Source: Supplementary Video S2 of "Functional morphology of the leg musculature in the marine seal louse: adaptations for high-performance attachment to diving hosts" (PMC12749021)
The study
The authors compare the legs and leg muscles of the seal louse (Echinophthirius horridus), a wingless blood-feeding insect living in the fur of seals, with those of the human head louse, using X-ray microtomography and confocal microscopy. They also film live seal lice on different substrates.

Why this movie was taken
It belongs to the substrate tests. Live, untreated seal lice were left free on polishing paper of 0.3, 1 or 12 µm roughness and filmed through a stereomicroscope in brightfield at 25 frames per second. No stain or fluorescent marker; colours are natural. Single panel, no scale bar or clock visible. The first and last frames differ in magnification and in the louse's orientation, so the file may join several clips; which roughness is shown, and whether it is the same louse, is unsure. The body has a head, a thorax bearing three pairs of legs, and an abdomen.

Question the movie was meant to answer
How do the louse's body, legs and claws behave on a flat surface, and does its position change?

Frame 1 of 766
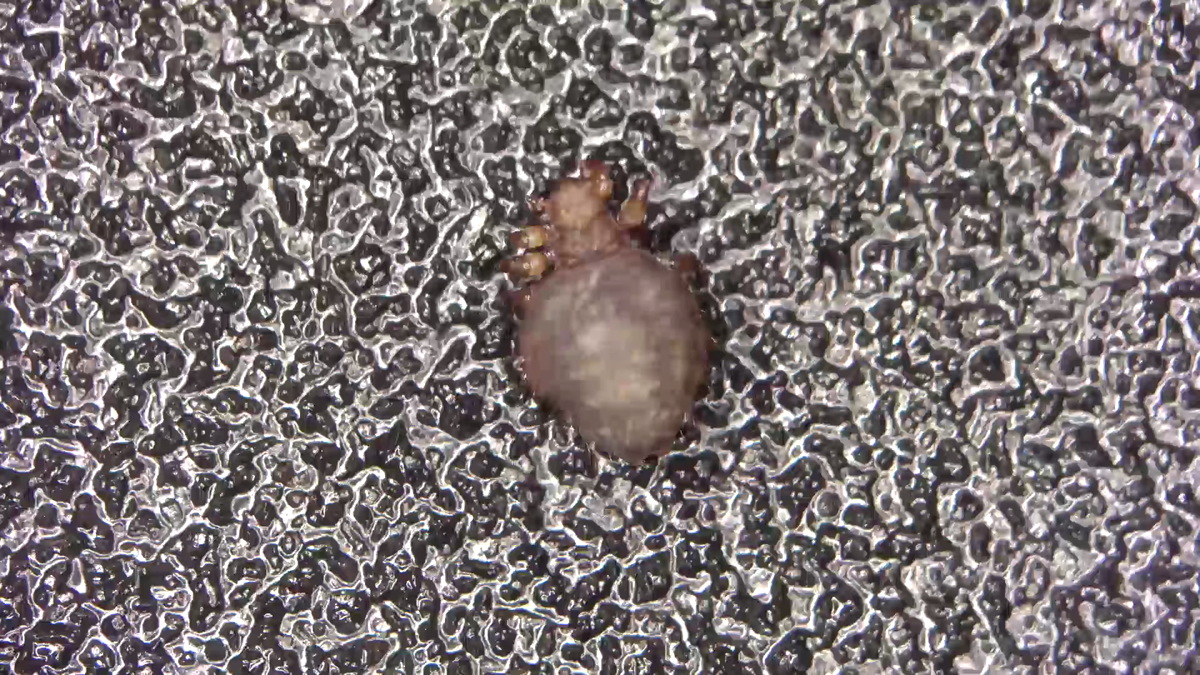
The seal louse is a wingless parasite built to hold on to its host. Its narrow head carries piercing mouthparts for taking blood, its compact thorax packs in the muscles of three leg pairs, and its large, flexible abdomen houses most of the gut and reproductive organs. In sucking lice generally, each leg ends in a single claw that a muscle in the leg pulls, through a tendon, against the tip of the tibia, clamping a hair like a pincer. Such a grip must resist drag and grooming while the seal dives. Polishing paper removes the hair, so the test asks whether legs specialised for clasping can still find purchase and push the body along a flat surface.

Here the louse rests on its legs with its abdomen low against the paper, probably seen from above. The stout legs stay short and close to the thorax: two amber segments project on one side and a foreleg reaches beside the head on the other, while the remaining legs are largely hidden. The abdomen is broad and rounded, with fine bristles along its margin. The claws cannot be resolved well enough to tell whether they catch the surface, and one frame cannot show whether the louse is walking, struggling or still.

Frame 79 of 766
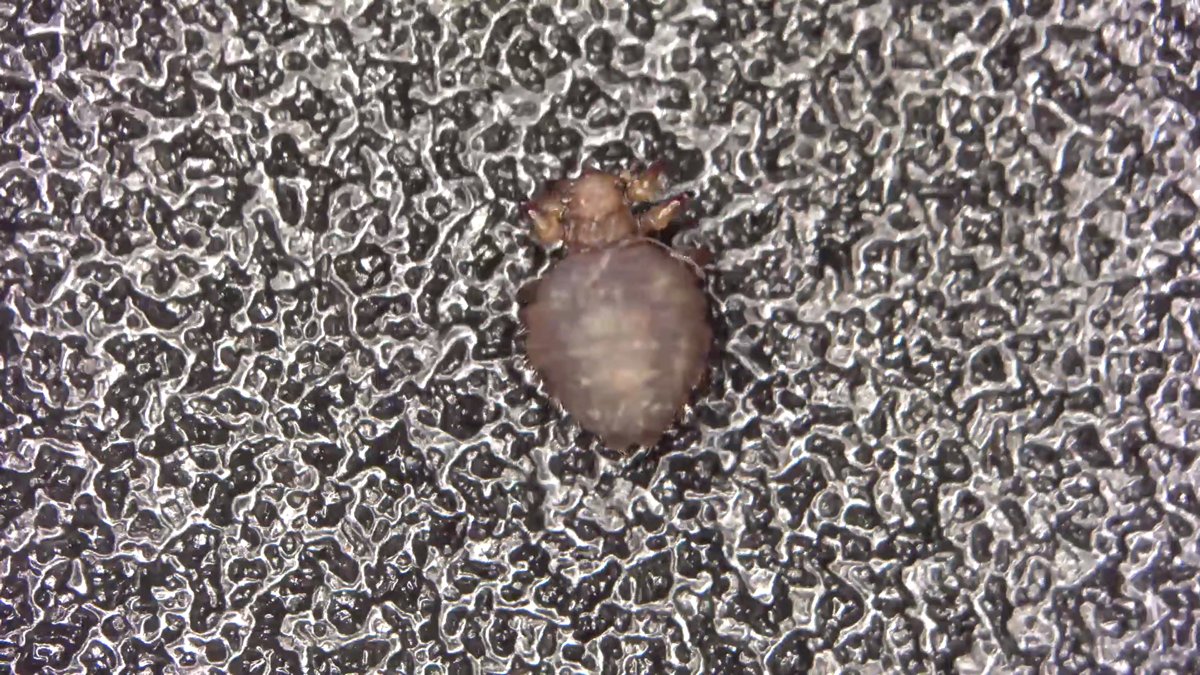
The louse is active: over about three seconds its legs repeatedly reach and reposition, while the whole body barely travels. The foreleg and the leg behind it on one side swing out from beside the head, and the opposite foreleg alternates between reaching forward and lying back. The head and thorax swivel as the legs shift, and the head moves sideways by roughly 7% of body length. The leg first called a foreleg beside the head is probably a middle leg, since it swings outward while another leg unfolds in front of it.

The abdomen straightens and creeps forward by about 5% of body length, while the head hardly advances, so the forebody now sits closer to it. A pale diagonal line across the front of the abdomen is probably a hair or fibre stuck to the louse rather than part of its cuticle, since its free end comes to hang beyond the abdomen's edge, across the hind leg. The front legs are probably catching the surface briefly and dragging the heavy abdomen. Slipping claws would also explain so little progress, but claw contact is not resolved.

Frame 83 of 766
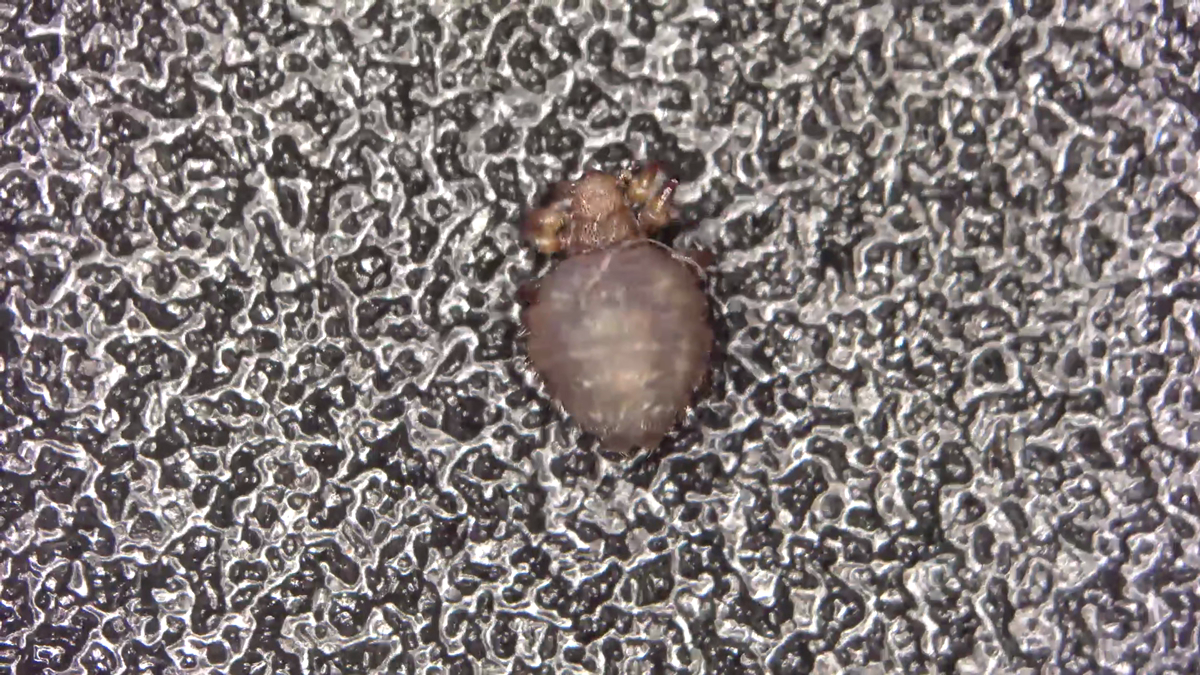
The louse makes another quick leg stroke without moving itself forward. Within about 0.16 s the middle leg on its right side (if we see it from above) swings from pointing outward to pointing forward beside the head. The exposed leg on its left folds from an outstretched pose toward the thorax. Most of both movements is over within the first 0.04 s; the right leg then turns only a little further. The abdomen stays essentially in place, and a short dark projection, probably the tip of a hind leg, becomes clearer at its left edge.

The right leg is probably in its recovery swing, reaching for new purchase, while flexor muscles draw the left leg in. If the left claw were firmly anchored, that pull should move or turn the body, so it probably slipped or was lifted clear. This stroke therefore gives no support to the earlier idea that the front legs drag the abdomen, though one stroke cannot rule it out.

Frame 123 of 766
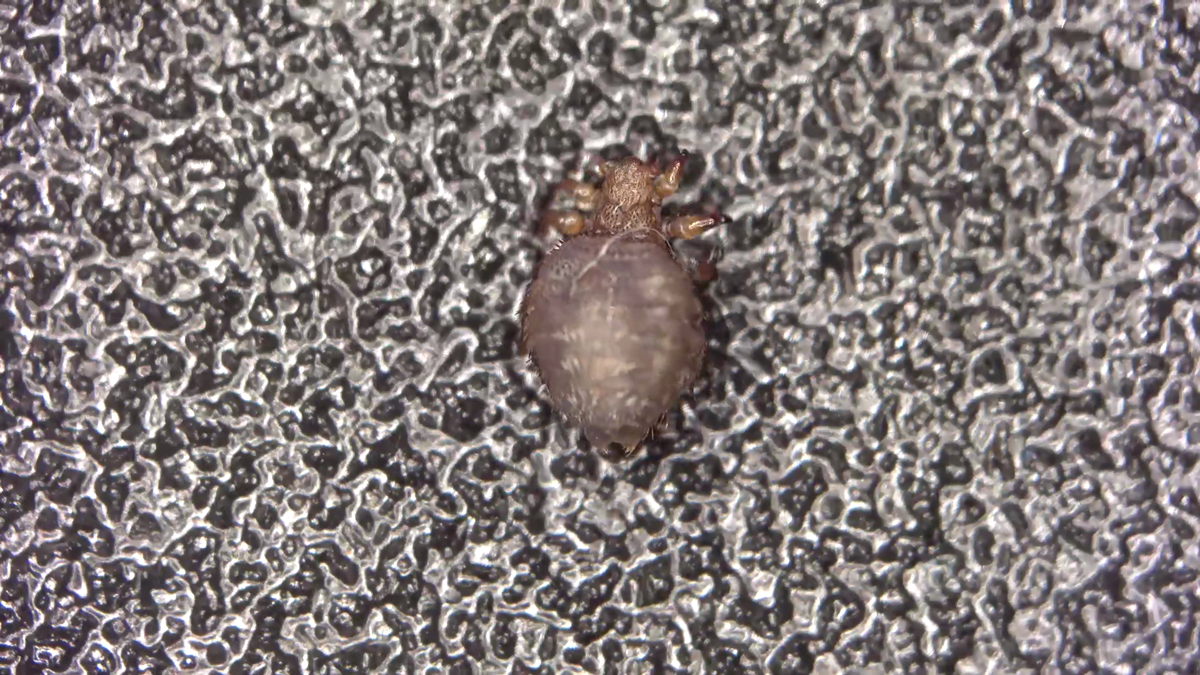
The louse now gains a little ground with its forebody, but the abdomen stretches rather than following. At first both forelegs come to reach forward beside the head, while the right middle leg swings from forward to sideways. About 0.8 s in, the left foreleg draws back, and over the next half second or so the head and thorax advance by about 4% of body length. The larger movement is sideways: over the interval the head shifts toward the louse's right by about a tenth of body length.

That timing fits a brief pull by the left foreleg, partly reviving the idea that the front legs drag the body, but a straight pull should have brought more advance than sideways drift, so the forebody was probably also pushed or swung to the right. Claw contact remains unseen. The abdomen's tip barely moves, so the abdomen becomes slightly longer and narrower, as expected of a soft, fluid-filled body held back by friction or its own weight. Abdominal muscles could also contribute. The left hind leg disappears under the abdomen, and the right one is hidden before reappearing, so the hind legs move too, but their push cannot be judged.

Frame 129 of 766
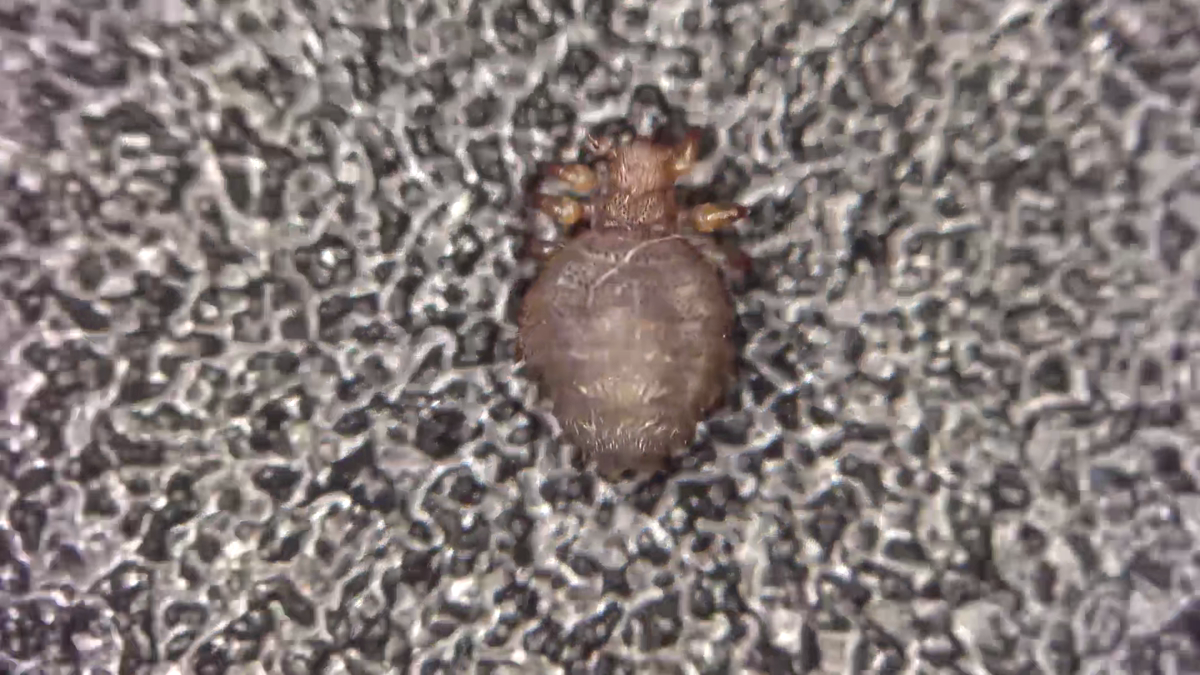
The louse pauses in its stepping, and it gains no ground on the paper during this 0.24 s. It looks about 15% larger, but the surface texture spreads outward by a similar proportion, so this is a change of magnification and not growth, advance or abdominal swelling. The forelegs and middle legs keep nearly the same poses beside the head and thorax. The right hind leg still shows at the abdomen's shoulder, and a dark part of the left one is now visible behind the middle leg, probably after a small shift.

The abdomen's rear end looks blunter. This could be the soft abdomen relaxing after the earlier stretch, or its tip tilting slightly, but the change appears abruptly as the picture blurs, so the evidence is weak. With no stroke under way, this interval cannot test whether the foreleg pull grips the paper. The forebody does not slide back, which fits legs that hold the surface or simply friction beneath a resting body.

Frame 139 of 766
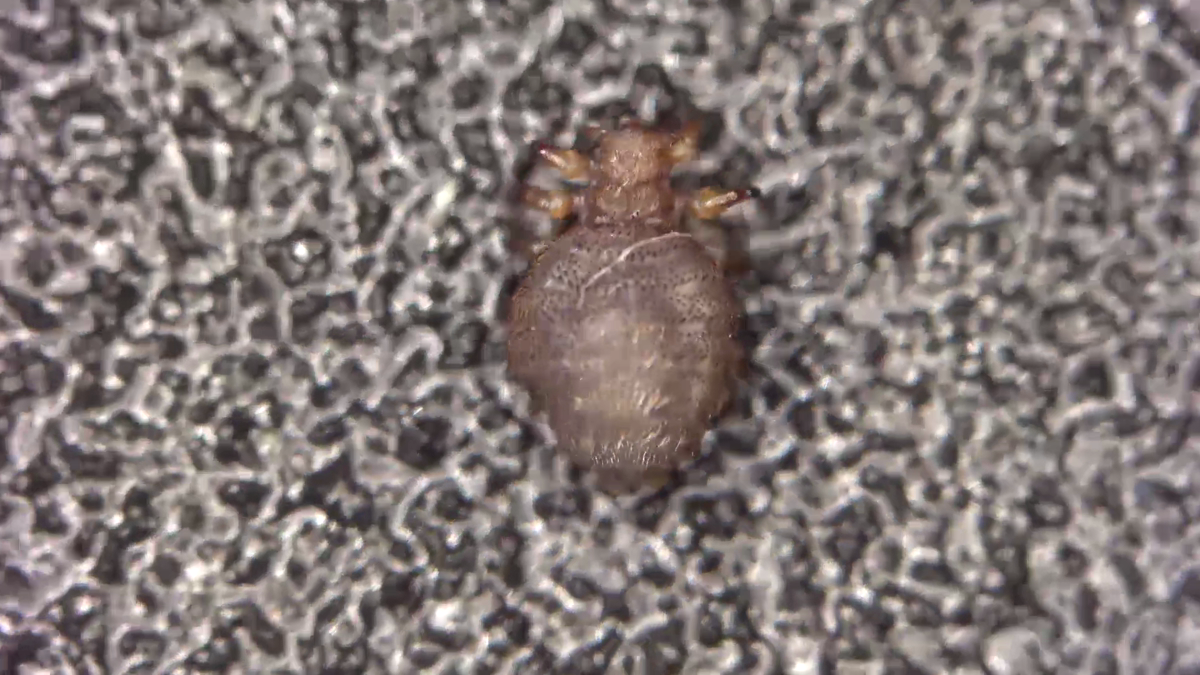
The louse resumes small leg adjustments, but it gains no clear ground on the paper in 0.4 s. Its left foreleg swings from sideways to obliquely forward, mostly within a frame or two early on, then holds there. Its right middle leg turns slightly forward and straightens, ending with a dark, pointed tip that is probably the claw held open. In insects generally, the claw has a flexor but no extensor muscle, so it reopens when the flexor relaxes, and this pose fits a leg reaching for purchase rather than clamping.

The head and thorax shift slightly toward the louse's left, while the abdomen follows less, which suggests flexing at the soft front of the abdomen. The head keeps about the same distance from a dark mark in the paper ahead, and most of the apparent enlargement is continued magnification. The moving legs therefore delivered no visible thrust; they were probably in recovery or found no hold.

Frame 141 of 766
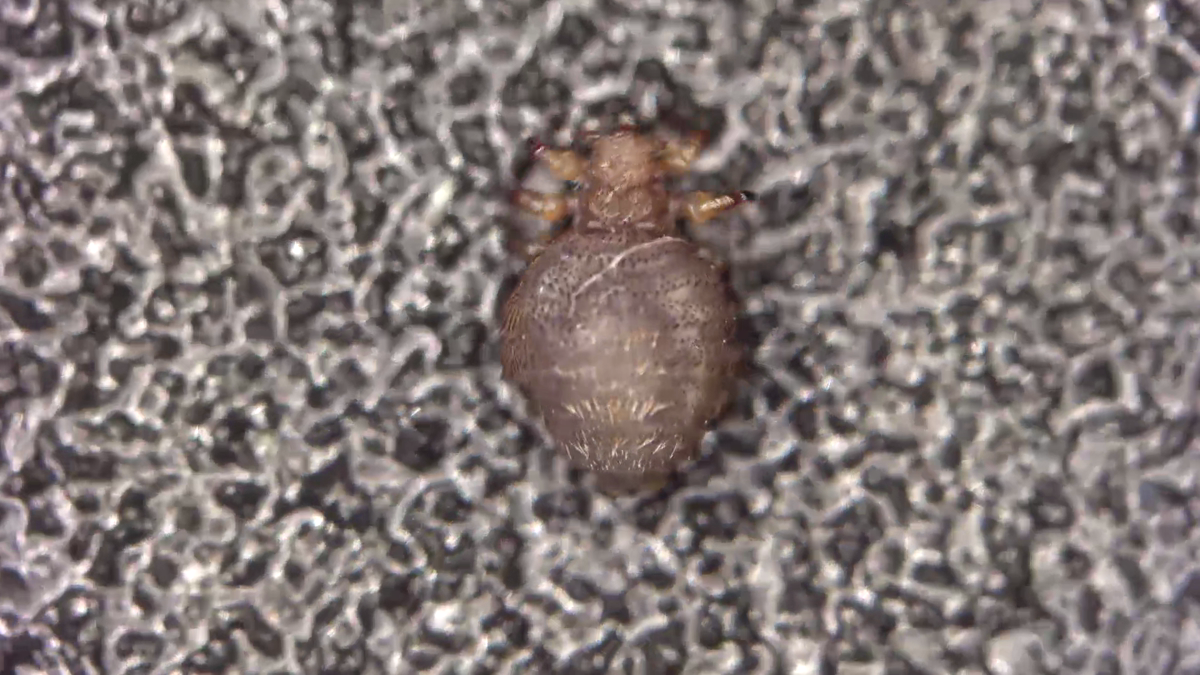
The louse makes no new step in these 0.08 s, but its whole body slips toward its left and slightly backward. Against the paper, the head, thorax and front of the abdomen shift together by roughly 3% of body length, and the abdomen's tip follows by nearly 2%. The shift is therefore more a slide of the body than a bend at its soft front, unlike the swing just before. Weight and friction do not hold the abdomen firmly at this moment, and the legs touching the paper, if any, give way with it.

Both left legs sit slightly farther out, largely because they ride with the thorax. The right middle leg stays stretched out, and its dark tip moves a little less than its base. That would fit a claw bracing on the paper while the leg pushes the thorax away, but the difference is too small to separate this from a free leg carried along. The louse gains no forward ground. The clearer transverse rows of abdominal bristles come from a focus change, not from bristles being raised.

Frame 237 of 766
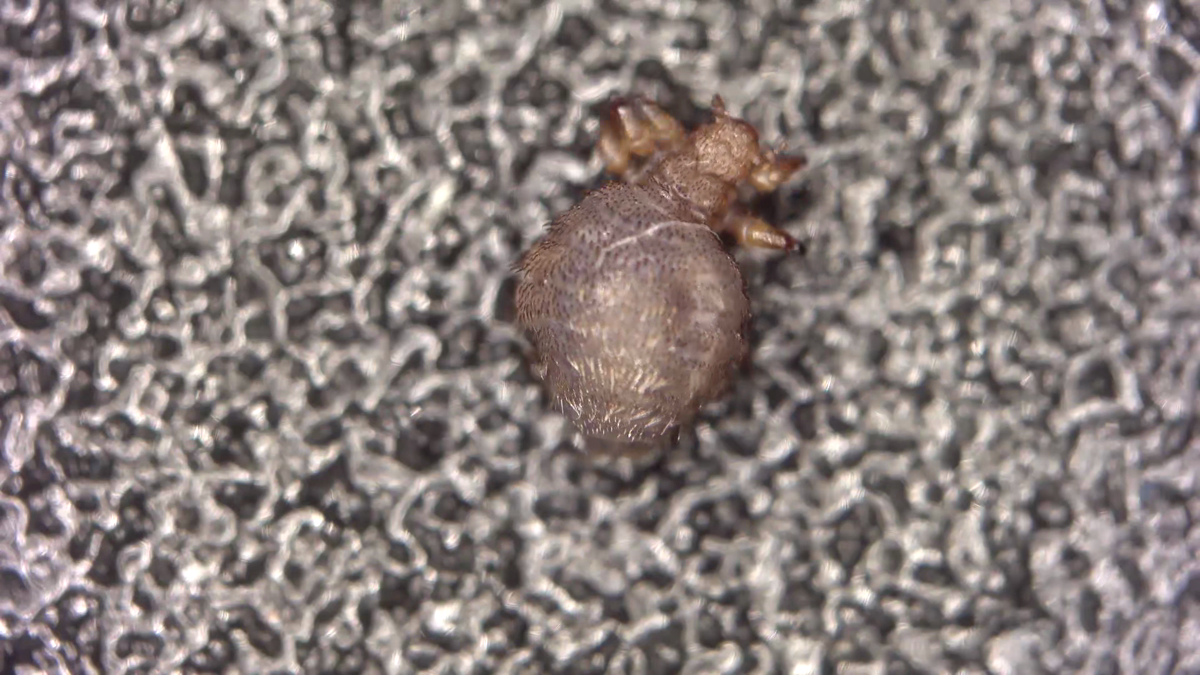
The louse now turns sharply toward its right and, for the first time, its whole abdomen clearly follows. Over about 3.8 s the head and thorax rotate roughly 40° against the fixed paper, mostly within the first 2 s, reversing the earlier swing to the left. The front of the abdomen rotates only about 20°, so the soft thorax–abdomen region again bends. Its rear moves forward by about a tenth of body length, mainly in two steps: a small one as the turn begins, and a lurch of about 5% within 0.2 s, some 2.6 s in.

All three left legs, on the outside of the turn, spread and reposition repeatedly, ending bunched beside the head. The right leg just ahead of the abdomen stays extended for much of the turn, folds over the third of a second before the lurch, and then reaches out again. Thorax and abdomen are carried forward together just as this leg is fully flexed, so it probably caught the paper and pulled. For the rest of the turn it may serve as a pivot, with the outer legs making larger strokes, as in many turning insects. The left legs also shift during the lurch, and hidden hind-leg pushing cannot be excluded, so which claws grip remains unresolved.

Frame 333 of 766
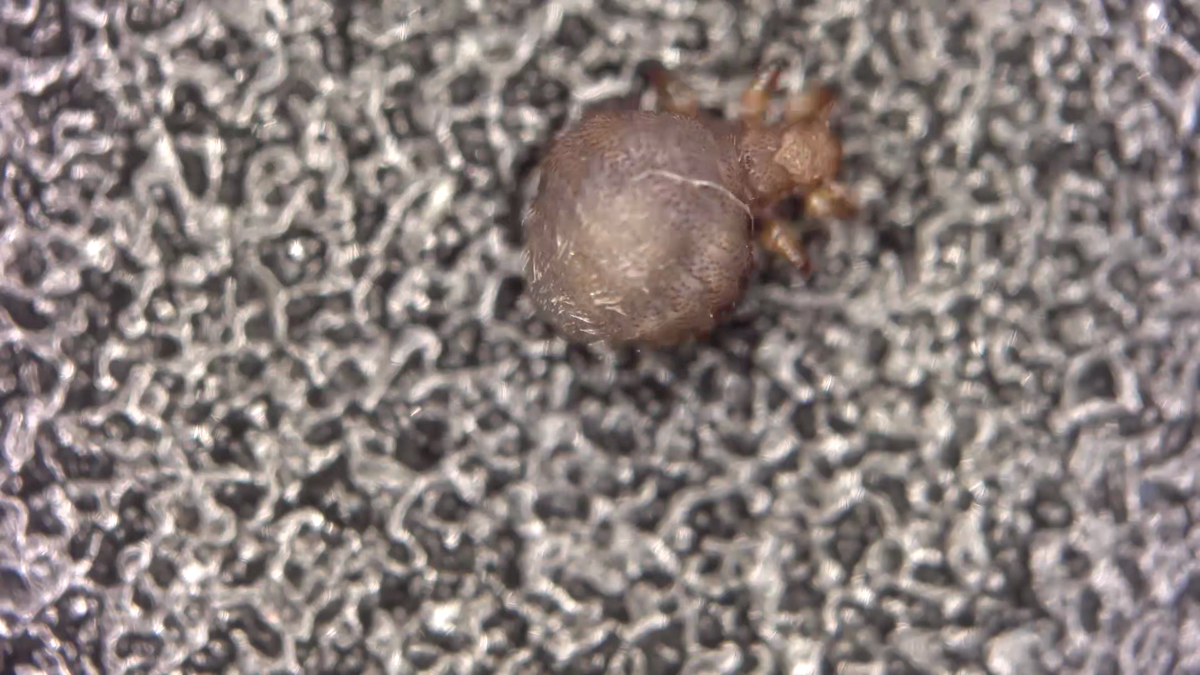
The louse completes a second stage of its right turn, and this time the abdomen itself swings round instead of only bending at its front. Over about 3.8 s the thorax and the front of the abdomen both rotate by some 30–35° against the unmoved paper. The abdomen also shifts by roughly a fifth of body length, mostly in a burst of about a second mid-interval. The head drifts slightly back as the abdomen catches up, then swings farther right at the end.

The left legs spread, gather and fold toward the thorax around this burst, then fan out again, which fits a power stroke followed by fresh reaching. The right middle leg's dark claw tip stays within about a tenth of body length of one place, strengthening the pivot idea, though its small shifts suggest slipping or re-gripping. The abdomen ends rounder, probably because its tension relaxed or its tip tilted; blur leaves this open. The louse has gained a new heading and has hauled its abdomen farther than at any earlier point, with hind-leg thrust still unresolved.

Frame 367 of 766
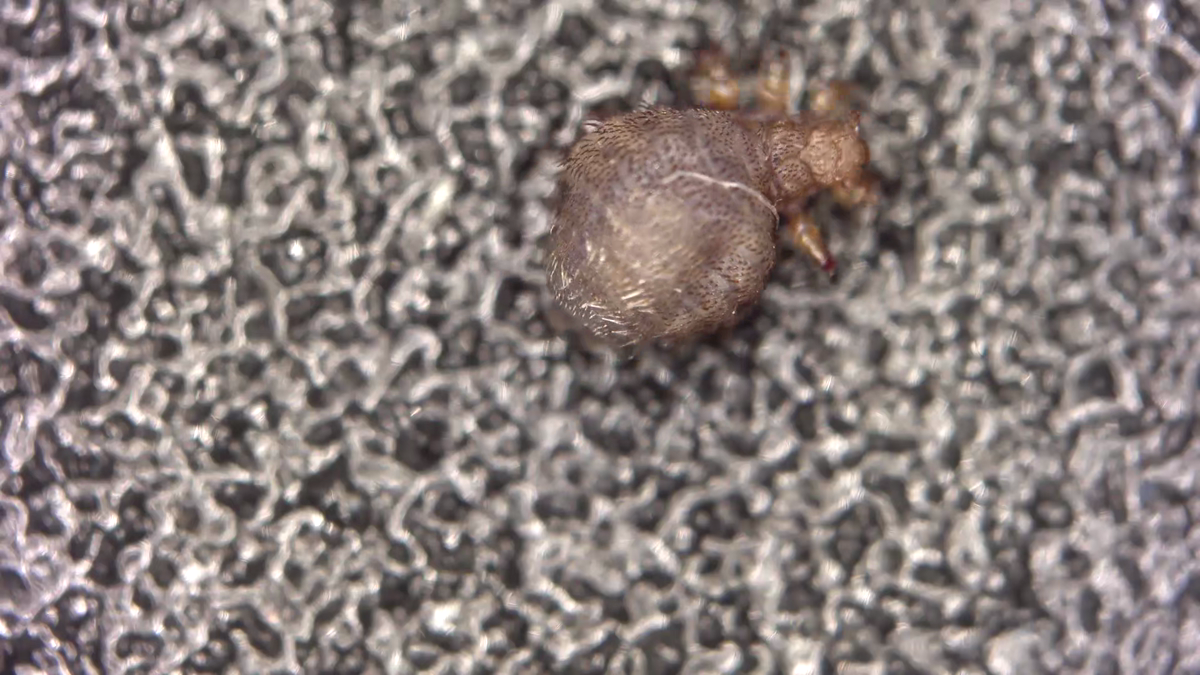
The louse now walks forward without turning. In 1.36 s its head, thorax and abdomen advance together by about 7–8% of body length over the unmoved paper, while the abdomen keeps its angle. Earlier the abdomen stretched or lagged behind, so here the legs' thrust overcomes its drag almost at once.

The left legs first gather beside the thorax with no gain in ground. The body then advances in two short bursts. During the first, the right middle leg folds, then reaches out again farther forward, so the likely pivot takes a step. The left foreleg also reaches out, exposing its dark claw, and draws back as the second burst occurs. The right claw tip stays almost in place during that burst, which fits a brief hold on the paper's relief. These are probably reach-and-pull cycles, though claw contact is unresolved and hidden hind legs could also push. The bristles look sharper because of focus, not a change in posture.

